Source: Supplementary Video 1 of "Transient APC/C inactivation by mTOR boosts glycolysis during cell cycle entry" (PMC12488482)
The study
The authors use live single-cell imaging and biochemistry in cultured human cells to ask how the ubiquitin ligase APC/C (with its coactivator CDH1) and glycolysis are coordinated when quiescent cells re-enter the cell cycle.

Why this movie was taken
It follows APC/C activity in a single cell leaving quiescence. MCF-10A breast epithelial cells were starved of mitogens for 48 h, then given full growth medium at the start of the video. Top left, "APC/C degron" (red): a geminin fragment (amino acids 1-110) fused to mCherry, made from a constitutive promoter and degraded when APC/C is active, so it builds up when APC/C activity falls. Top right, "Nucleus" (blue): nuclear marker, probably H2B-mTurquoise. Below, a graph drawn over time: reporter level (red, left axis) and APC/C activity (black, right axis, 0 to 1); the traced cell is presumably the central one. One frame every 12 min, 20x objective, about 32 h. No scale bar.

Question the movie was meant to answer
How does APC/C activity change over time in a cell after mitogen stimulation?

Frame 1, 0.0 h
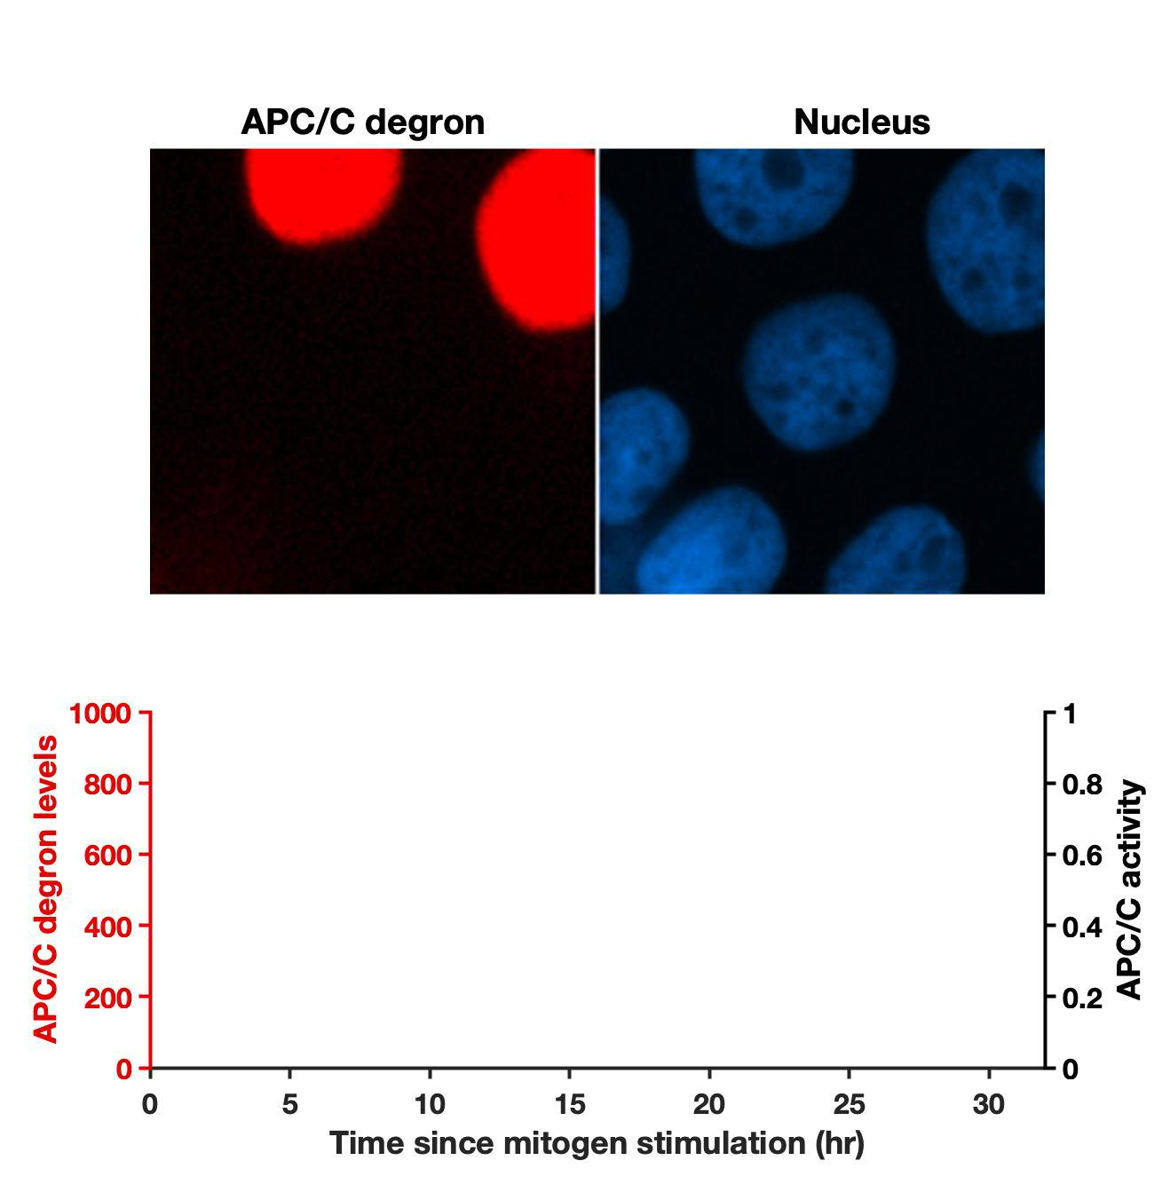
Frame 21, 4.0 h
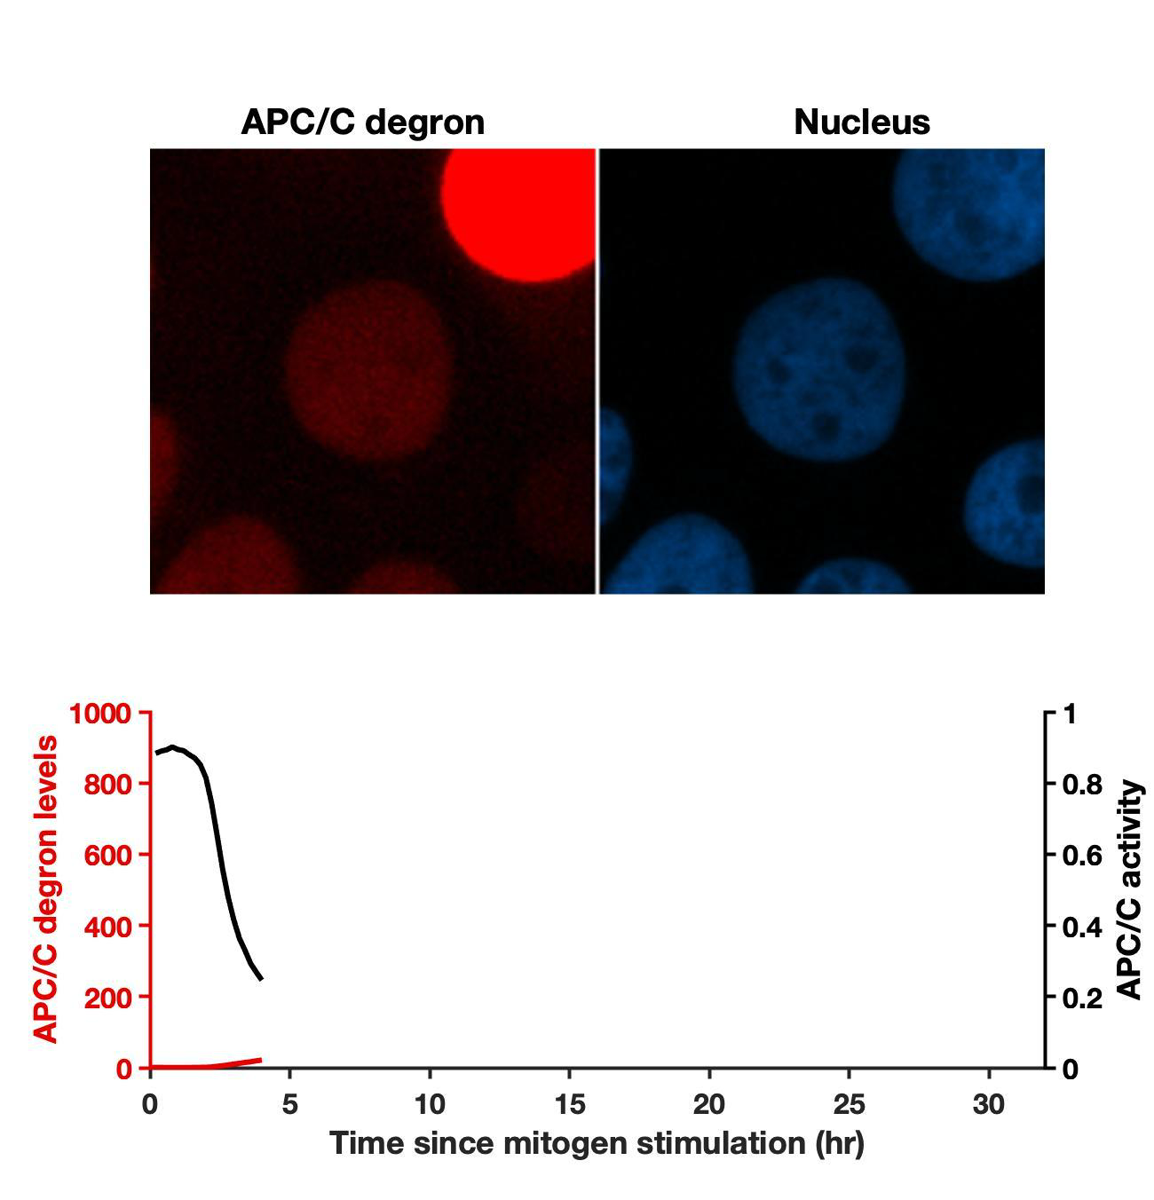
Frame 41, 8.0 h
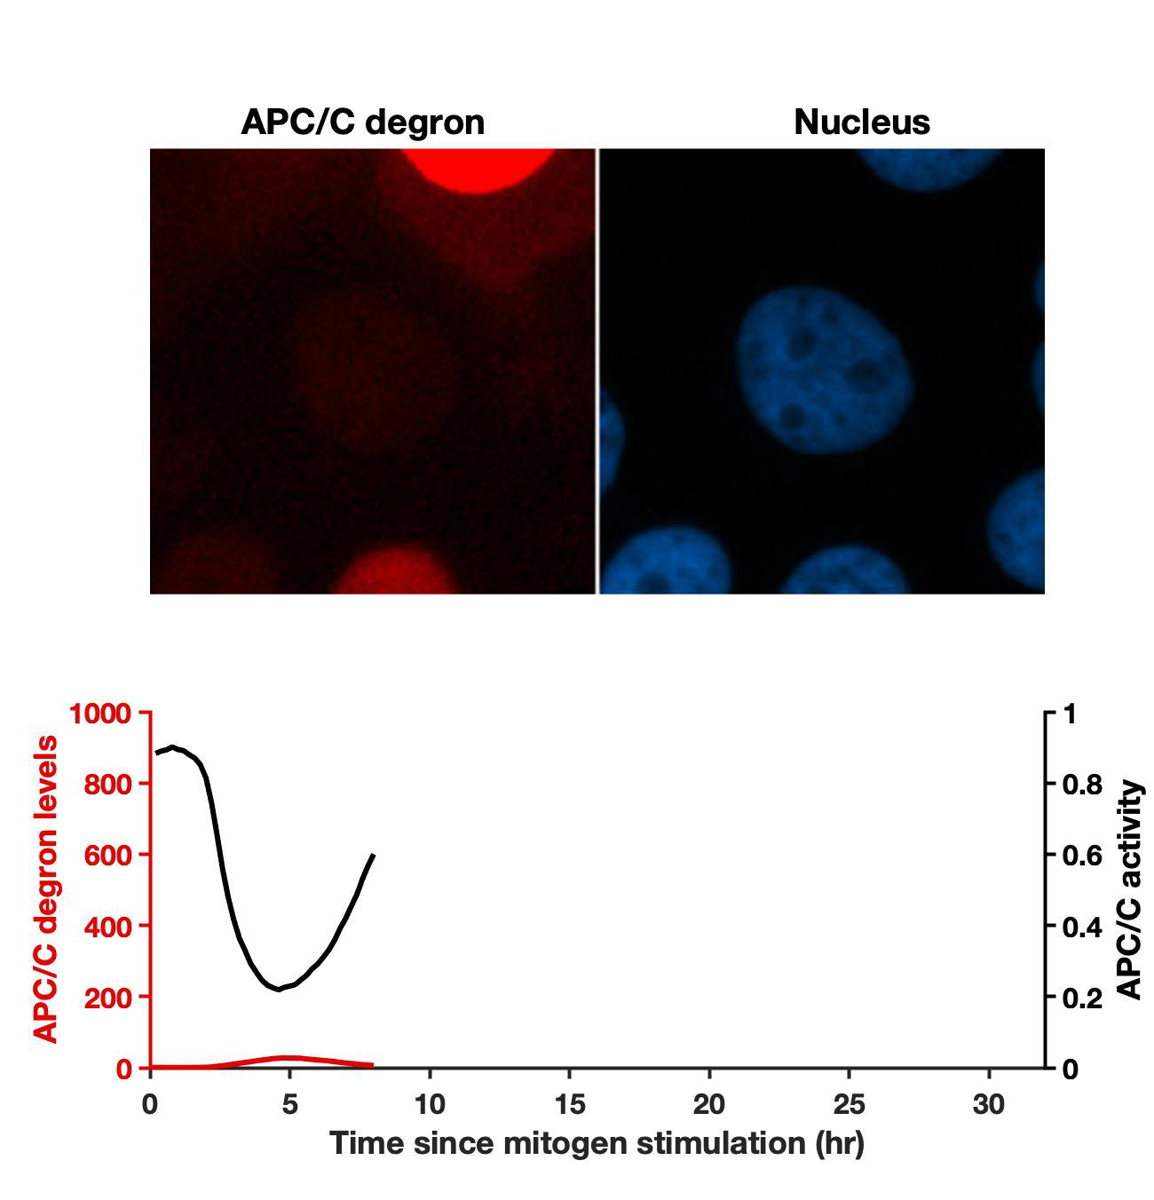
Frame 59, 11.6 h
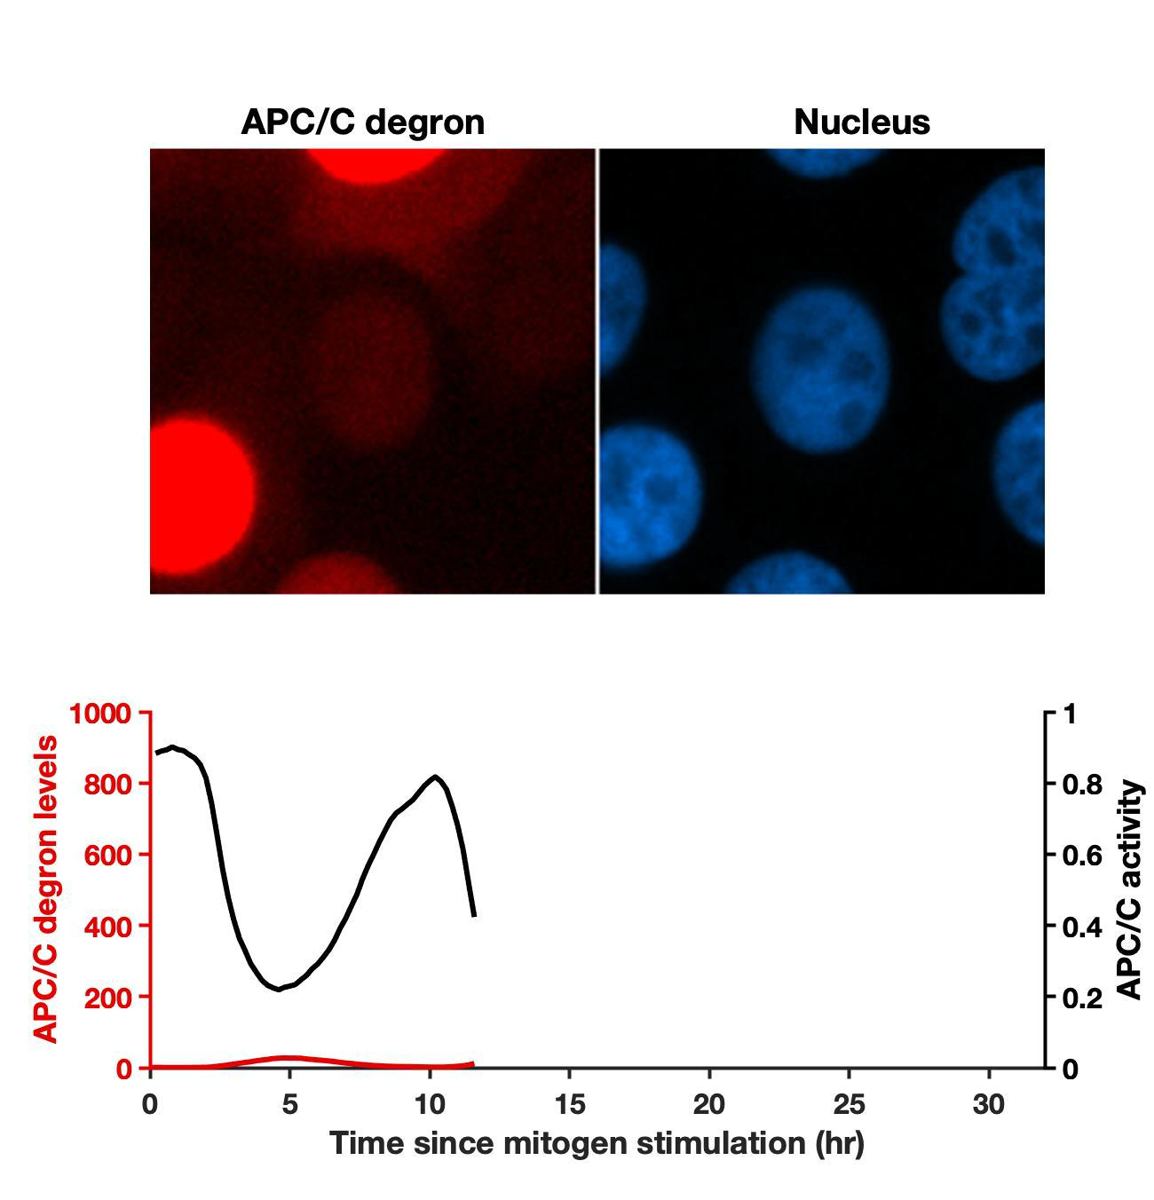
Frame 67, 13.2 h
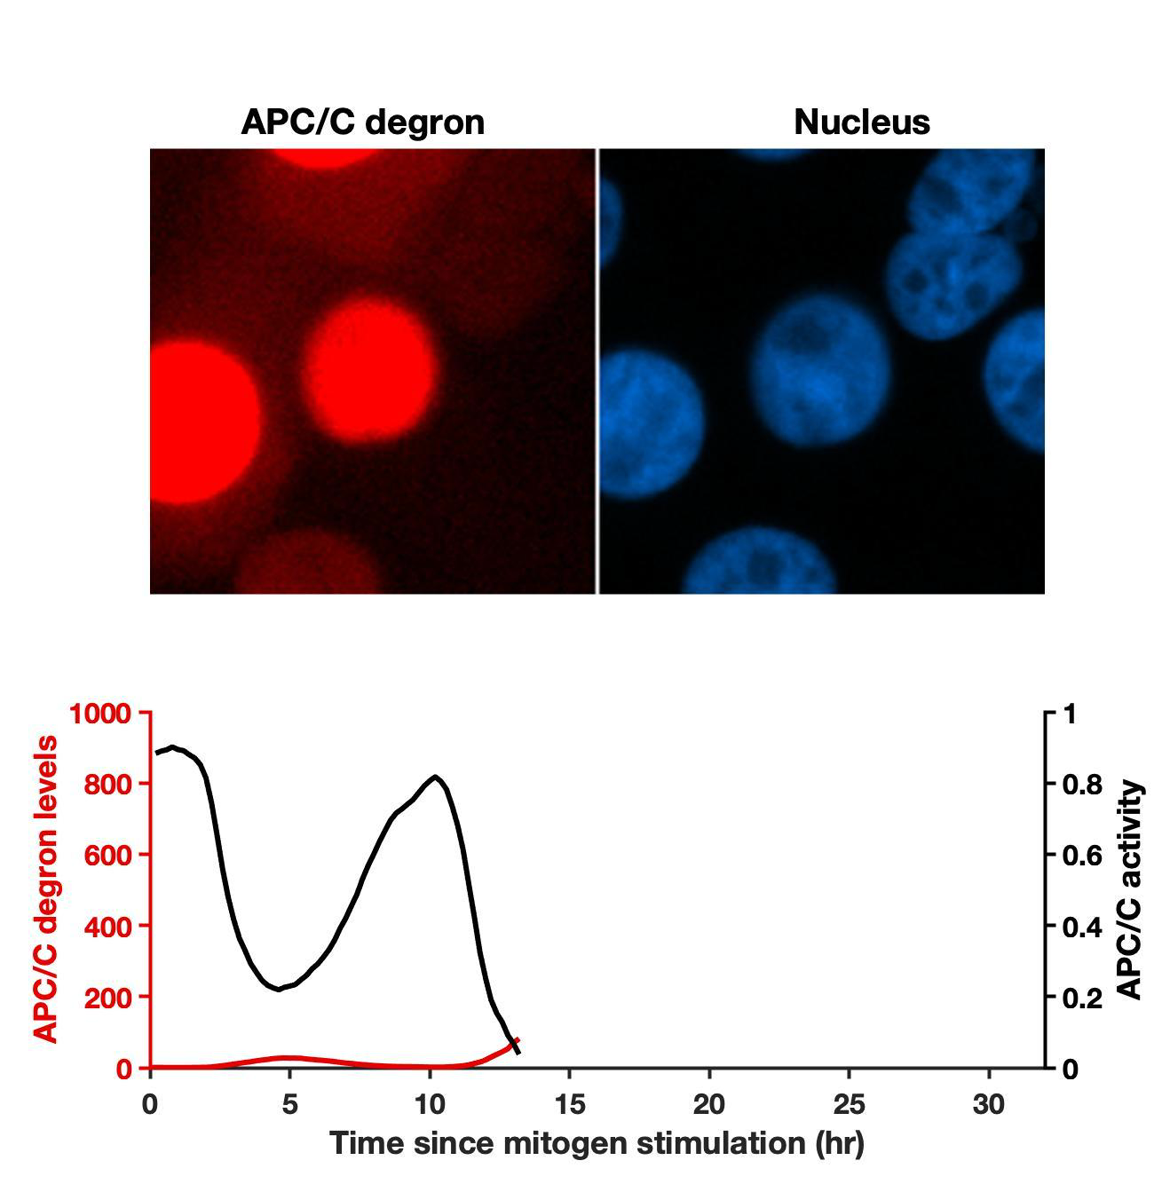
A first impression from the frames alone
APC/C is partly switched off and then restored hours before the lasting inactivation, without division. Seen: calculated activity falls from about 0.9 to 0.22 by about 4.6 h, then climbs to about 0.82 by 10.2 h. Nuclear degron rises to about 30 units and clears while the nucleus stays intact. Known: APC/C-CDH1 inactivation near S-phase entry is usually described as a single, self-reinforcing switch driven by CDK2 and EMI1. A reversible first wave within 2-3 h of mitogens is not predicted by that scheme. Inference: growth-factor signalling restrains CDH1 directly and then adapts, opening a short window in which APC/C substrates, possibly including glycolytic ones, are stabilised before commitment.

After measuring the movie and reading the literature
APC/C briefly dips before its lasting shutdown
In the first hours after growth factors return, a resting cell partly turns off a protein-destroying enzyme (APC/C) and then turns it back on without dividing, which is the headline result of the paper this movie comes from.

First, what is missing: no non-degradable reporter was found, and APC/C activity is calculated, not seen. The movies show reporter level only.

The traced cell does what the first reader saw. For about two hours after mitogens return its nucleus carries no measurable reporter. Reporter then builds up, peaks at 4.8 h and is cleared by about 10 h, with the nucleus intact; the lasting rise starts near 11 h. Measured from image pixels, nuclear red above the surrounding ring goes from about 0 to 63 and back to about 3 grey levels. The drawn activity curve goes 0.90, 0.23, 0.81, then 0.02.

The obvious artefacts fail. The nucleus spreads as reporter rises, which dilutes the blue marker, yet red multiplied by area still pulses. A background step at 1.2 h precedes the pulse and cancels on subtraction.

I tracked cells in the other two movies. In Video 2, 13 of 23 mitogen-treated cells rise and 11 of those reverse, against 0 of 21 quiescent, 1 of 21 with rapamycin and 0 of 17 with CDH1(T129A). In Video 3 only 6 mitogen cells could be followed: 3 rise and 1 reverses, too few to judge, although the untracked fraction falls from 0.65 to 0.20. With phosphatase inhibitor 10 of 15 rise and none reverses. So about half of stimulated cells show it, it needs mTOR and is blocked by a CDH1 site mutant, and its reversal needs phosphatase activity. With T129D, 5 of 6 risers still reverse, so that mutant does not hold APC/C off while normal CDH1 is present.

All this is the source paper's own claim. The text cites this video for it, and Fig. 1e plots a matching trace with an arrow at the dip. The paper shows 200 cells, other cell types and endogenous geminin, excludes MEK, CDK1/2, CDK4/6 and EMI1, maps T129, shows delayed phosphatase-dependent recovery, and ties the dip to PFKFB3 and cell cycle entry. The reader's inference was right in outline; the adaptation is attributed to a phosphatase, not to mTOR switching off.

Two cautions remain. The plotted minimum implies about 75% loss, the MG132 calibration about 33%. PFKFB3 mRNA also rises. The 54% widening of this one nucleus does not repeat. The nearest other paper opened, with the same cells and reporter, describes only the later EMI1-secured switch. Verdict: real, well explained, and already the headline of the source paper; nothing new is left.

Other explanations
1. Higher reporter synthesis after mitogens. Missing test: a non-degradable reporter from the same promoter; I found none in what I read, and it cannot be run here. For: mTOR raises translation. Against: reporter accumulation after MG132 at 1-5 h is roughly constant and much steeper; T129A removes the pulse (0 of 17). About 5% as main cause; a small contribution is not excluded.
2. Nuclear spreading, focus or illumination. For: in the traced cell area rises and falls nearly in step. Against: spreading dilutes (blue mean falls as red rises), area times mean red still pulses, and median nuclear area in the mitogen panels of Videos 2 and 3 shows no matching pulse. Under 2%.
3. Glow from bright neighbours. Against: ring 12-19 while the nucleus reaches 78. Under 1%.
4. A failed early CDK2/EMI1 switch. Against: CDK2 activity is low at the dip (Extended Data Fig. 2b); CDK1/2 inhibition and Emi1 knockdown have no significant effect. Under 2%.
5. Additional mTOR-dependent sites or regulators besides T129, raised by a referee. Compatible with the main account; about 25% as an extra contributor.

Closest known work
PMC12488482 (source, opened): same result, movie and mechanism; nothing in the finding is left as new.
PMC7576148 (opened in passages): nearest other paper; same cell line, mitogen release and degron reporter; describes APC/C-CDH1 inactivation as the later, EMI1-secured commitment step; no early reversible dip in the passages read.
PMC8343065 (review, opened in passages): summarises the single irreversible EMI1 switch; no early dip in the passages read.
PMC6649667 (Cappell 2016): tried, not in the open collection.
PMC4943722 (not opened; abstract only): budding-yeast biosensor, inactivation at Start.
PMC3083515 (not opened; abstract only): geminin persists in G1 of mouse pluripotent cells; not a mitogen-triggered pulse.

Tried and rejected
Nuclear shape, focus, saturation, neighbour glow, background step and frame repetition as sources of the pulse: rejected. Nuclear-area pulse as a general response: not repeated (drawn masks at low resolution, a coarse test). First segmentation failed on wrong panel bounds, redone.
Results against my reading: Video 3 mitogen tracks, only 1 of 3 risers reverses (6 cells trackable); about 10 of 23 Video 2 mitogen cells never cross the rise threshold; 1 of 8 quiescent cells in Video 3 and 1 of 21 rapamycin cells rise. Untracked fractions made T129D look sustained (0.68 at 12 h), but tracking contradicts that (5 of 6 reverse), so I drop the sustained claim; the two measures disagree and the field is small. In the phosphatase-inhibitor panel the number of dim nuclei falls from 31 to about 13 as nuclei brighten or cluster. Plotted minimum (0.23) against 33% calibration: kept as uncertainty in depth.

